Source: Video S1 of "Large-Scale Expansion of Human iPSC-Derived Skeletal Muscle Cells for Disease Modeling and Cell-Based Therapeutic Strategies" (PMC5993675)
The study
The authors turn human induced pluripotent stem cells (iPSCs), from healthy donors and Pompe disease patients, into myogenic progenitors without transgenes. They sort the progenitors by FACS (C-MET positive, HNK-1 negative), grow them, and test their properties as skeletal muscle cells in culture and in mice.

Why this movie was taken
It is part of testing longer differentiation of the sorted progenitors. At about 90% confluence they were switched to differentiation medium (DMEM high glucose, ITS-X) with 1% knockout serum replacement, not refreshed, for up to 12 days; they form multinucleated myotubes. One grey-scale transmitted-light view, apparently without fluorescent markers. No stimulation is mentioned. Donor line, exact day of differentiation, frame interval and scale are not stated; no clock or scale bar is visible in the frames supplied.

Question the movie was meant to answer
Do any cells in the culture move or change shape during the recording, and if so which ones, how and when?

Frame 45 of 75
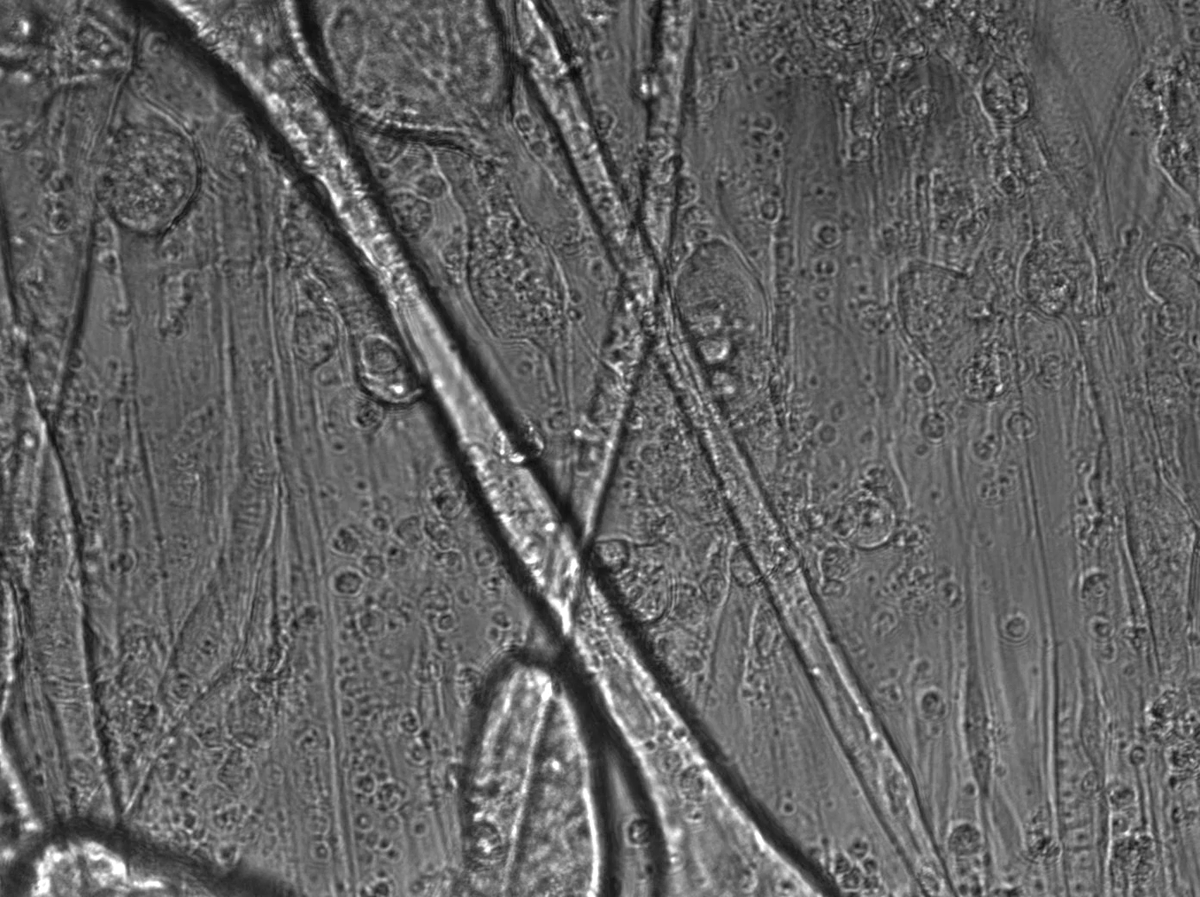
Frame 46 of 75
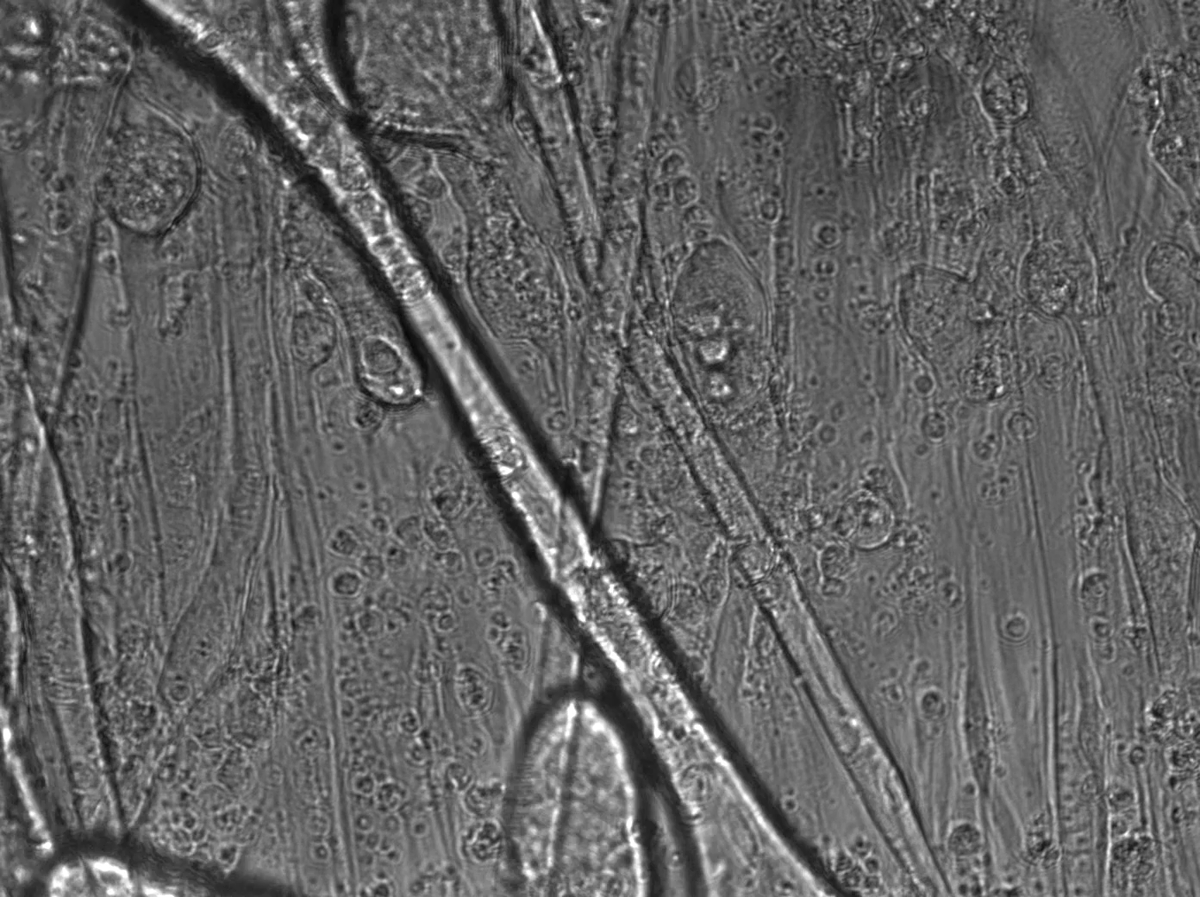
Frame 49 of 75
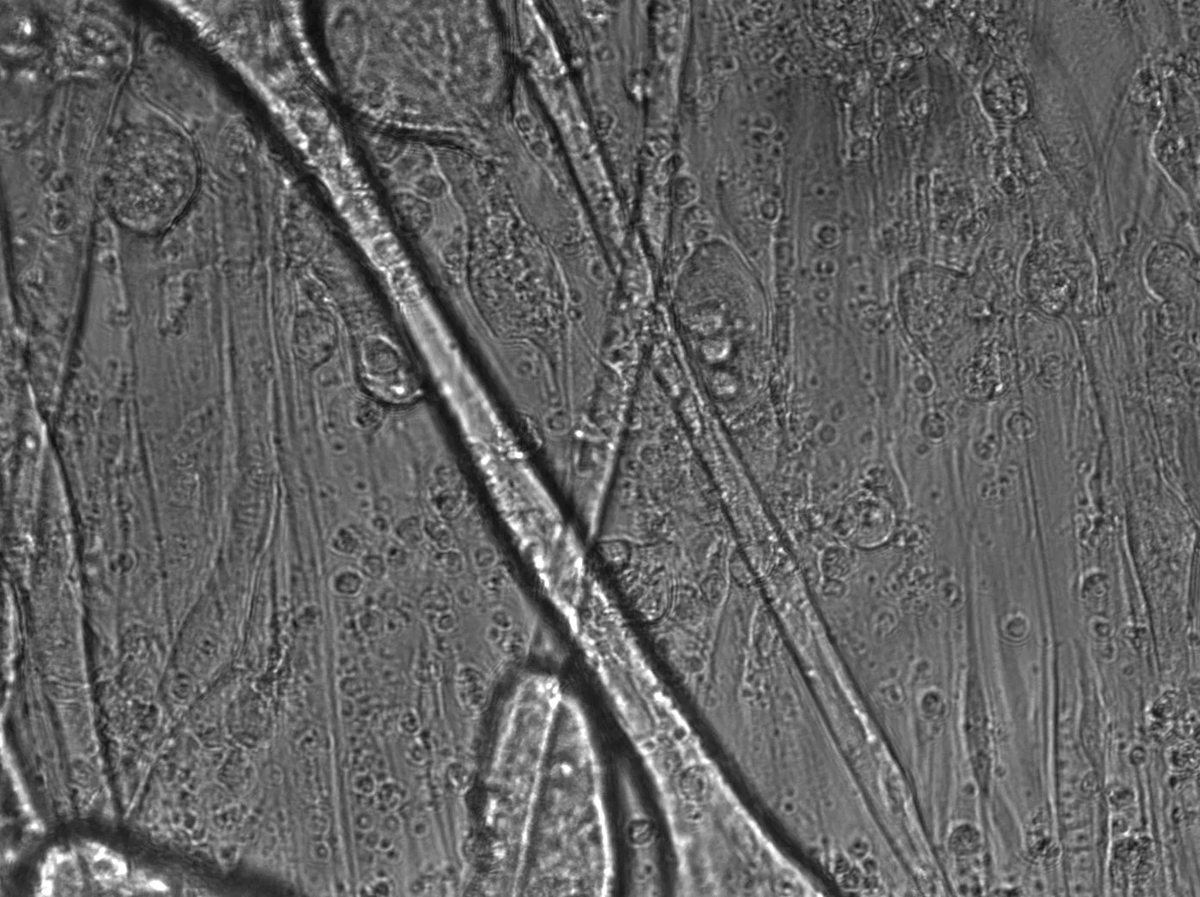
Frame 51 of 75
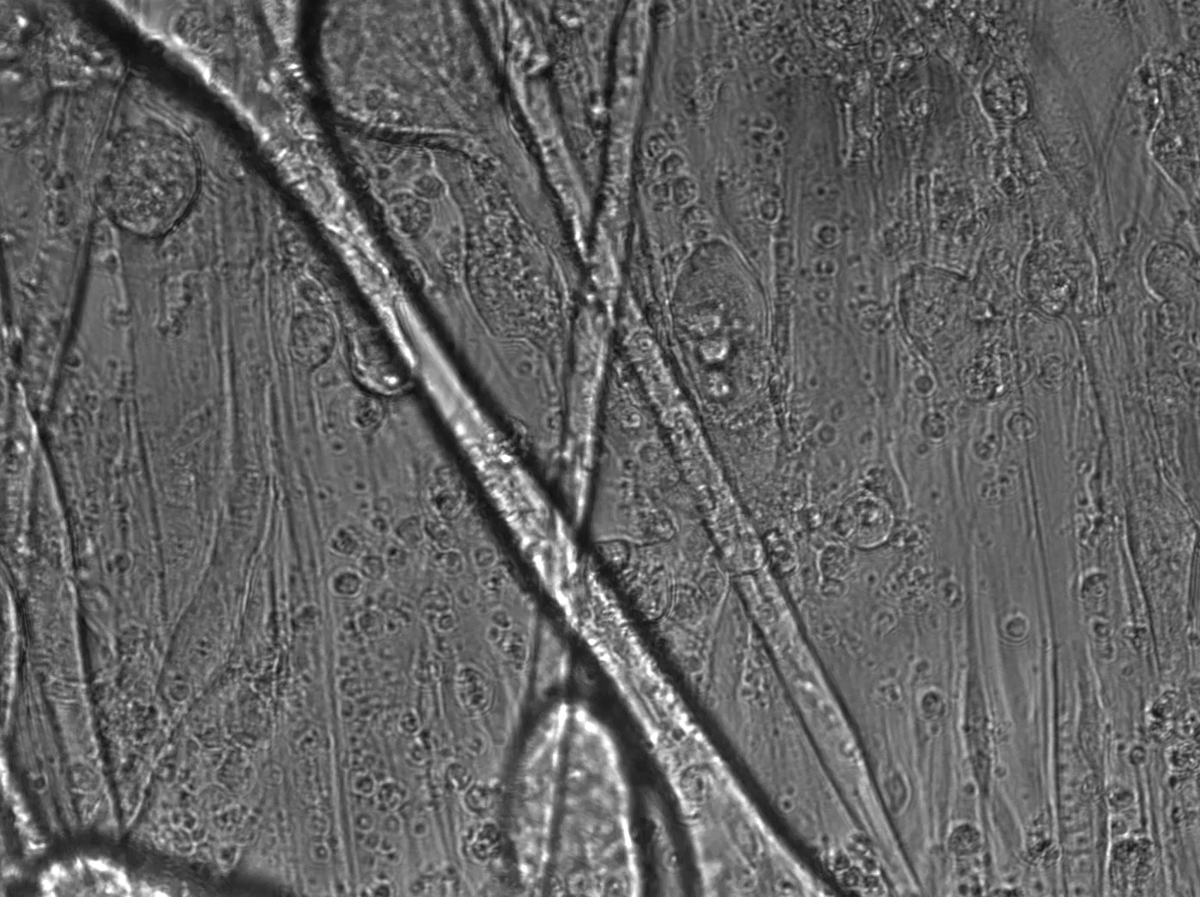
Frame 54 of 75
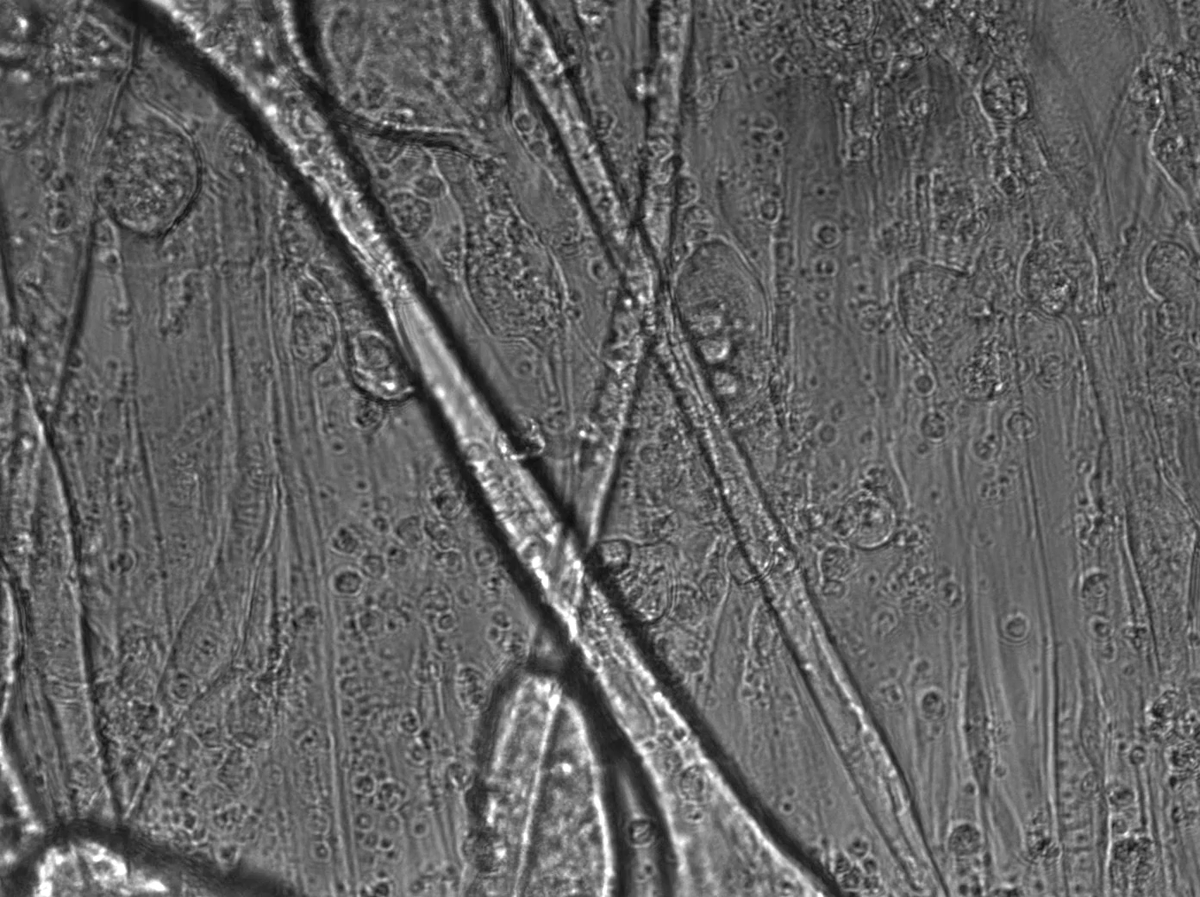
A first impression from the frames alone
The change in firing rhythm coincides with a change in the movement pattern at the fifth twitch. Seen: onset intervals are 8, 9, 12 and 13 frames, then 5, 5 and 5, then no twitch for the last 14 frames. The twitch that opens the fast bout, at frame 46, is also the only one in which the thick myotube's upper part and side arm are drawn toward the crossing pair instead of away. Inference: one event could link both, for example a different site of excitation, failure of a cell that usually pulls the side arm, or a change of load acting on excitability through stretch-sensitive channels. The coincidence occurs once, so it may be chance.

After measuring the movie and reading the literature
One odd muscle twitch starts a fast run
In a dish of lab-grown human muscle fibres that twitch by themselves, one twitch of eight lacked the usual leftward movement of the main fibre and was followed by three more twitches in quick succession; this happened once, so a link between the two is untested and may be chance.

The deciding tests, a long recording with many odd twitches, voltage or calcium imaging, or stretching the side arm, cannot be run on this movie. The link proposed by the first reader is therefore untested, and it rests on one twitch of eight.

The observation itself holds. These human muscle fibres twitch spontaneously at frames 4, 12, 21, 33, 46, 51, 56 and 61. The gaps lengthen from 8 to 13 frames, then there are three of 5, then no twitch for 14 frames, a quiet barely longer than the earlier gap of 13.

In seven twitches the upper thick fibre bows left at onset, by 10 to 53 pixels at rows 130 and 250. At frame 46 it moves 1 to 11 pixels right, and its side arm 20 pixels right, though its uppermost left edge still moves left by 15. The background is still and the lower half of the fibre moves as usual. The left bow is still missing in frame 47, so incomplete sampling is not the cause. The simplest reading is that one usual pull is absent. What supplies it cannot be seen; the far-left cells moved normally.

Does this event set the rhythm? Two results speak against needing that. A right-hand group of cells drops out of three of eight twitches (21, 46, 51); twitch 21 was followed by a long gap, and 56, which had the group, by a short one. The thick fibre moved ordinarily again at 51 while the short gaps went on. One odd twitch among eight would open the fast run by chance one time in eight, before counting the features that could have been chosen.

Other results speak for a link. Twitches 46 and 51, which open the run, both lacked the right group. Short gaps would come last in only 2.9% of random orders. The thick fibre crept right at frames 43 and 45, before the odd twitch, so a slackening tether remains possible.

The second movie has irregular gaps and no reversed twitch. One of its onsets, at 25, looked odd and was best read as half sampled, although its right side lagged. A weak bump at 29 fits no template well, and a cell clump moved unusually at frames 6-9.

The paper says only that the fibres contracted spontaneously; Figure 2, Figure S2 and the supplement passages show no analysis of it. Electrode work on mouse myotubes shows that spikes start in different places and that not every site joins each one, and rat myotubes fire bursts. Variable participation is a new example of a known behaviour; the coincidence with rhythm is seen once.

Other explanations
1. One event links both, such as a shift of excitation site (about 15%). For: twitch 46 is the weakest, with altered participation in two places, at the start of the run. Against: ordinary upper-tube geometry is back at 51 while the interval stays 5. Untested: no timing between groups can be resolved at this frame rate and there is no electrical readout.
2. A mechanical change before the twitch, such as a slackening tether, alters load and then excitability (about 10%). For: the thick tube crept right at frames 43 and 45. Against: its rest position also drifted after the first twitch without a shortening of gaps. Untested: no stretch was applied.
3. Imaging artefact, sampling phase or frame splice (under 5%). Against: static background, ordinary lower-tube motion in the same frame, movement still missing at frame 47. Tube roll or a focus change may exaggerate the edge shift, but side arm and tube edges agree.

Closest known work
Nearest, opened: PMC6190753, mouse myotubes on high-density electrodes; synchronized spikes start in different places, run in opposite directions, and not all electrodes take part in each spike. Same: participation and origin vary from event to event in a coupled culture. Differs: electrical, mouse, older cultures, no link to interval or movement geometry.
PMC5095645 (opened): rat myotubes fire concomitant bursts and appear electrically connected; branches or coupled myotubes that do not fire together are discussed. Differs: no movement analysis.
PMC4672046 (opened): human pluripotent-cell-derived myotubes contract spontaneously, with video; the passages read give no rhythm or geometry.
PMC9189389, PMC7712960, PMC5760720: seen as search abstracts only, not opened.
Left as new: only that, in one movie of human iPSC-derived myotubes, altered movement geometry and a change of interval coincide once. Eight searches found no paper on such a link in myotubes.

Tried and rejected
Dense optical flow was too slow and was abandoned. Simple strip correlation mis-locked on repeated edges in the pair and loop, so edge tracing and 2-D templates were used; one edge track (row 250) jumped falsely at frames 26-31 and those values were not used. The 2-D search was limited to 60 px and reaches the limit in places, so only edge tracks are used for the upper tube. Phase correlation failed on a library argument and was rewritten.

Movie 2: the onset field at 24 to 25 correlated poorly with other twitches (-0.05 to 0.43), which would have repeated the finding; against a rested frame it reaches the normal template at frame 26 (projection 1.04, o+1 pattern correlation 0.81), so it is read as a part-sampled onset. The right third lagged at frame 25 (0.22 vs 0.59 left and 0.68 mid), so a real delay between groups there is not excluded.

Failed left unit: the far-left sheet moved within the range of other twitches at 46, against that idea.

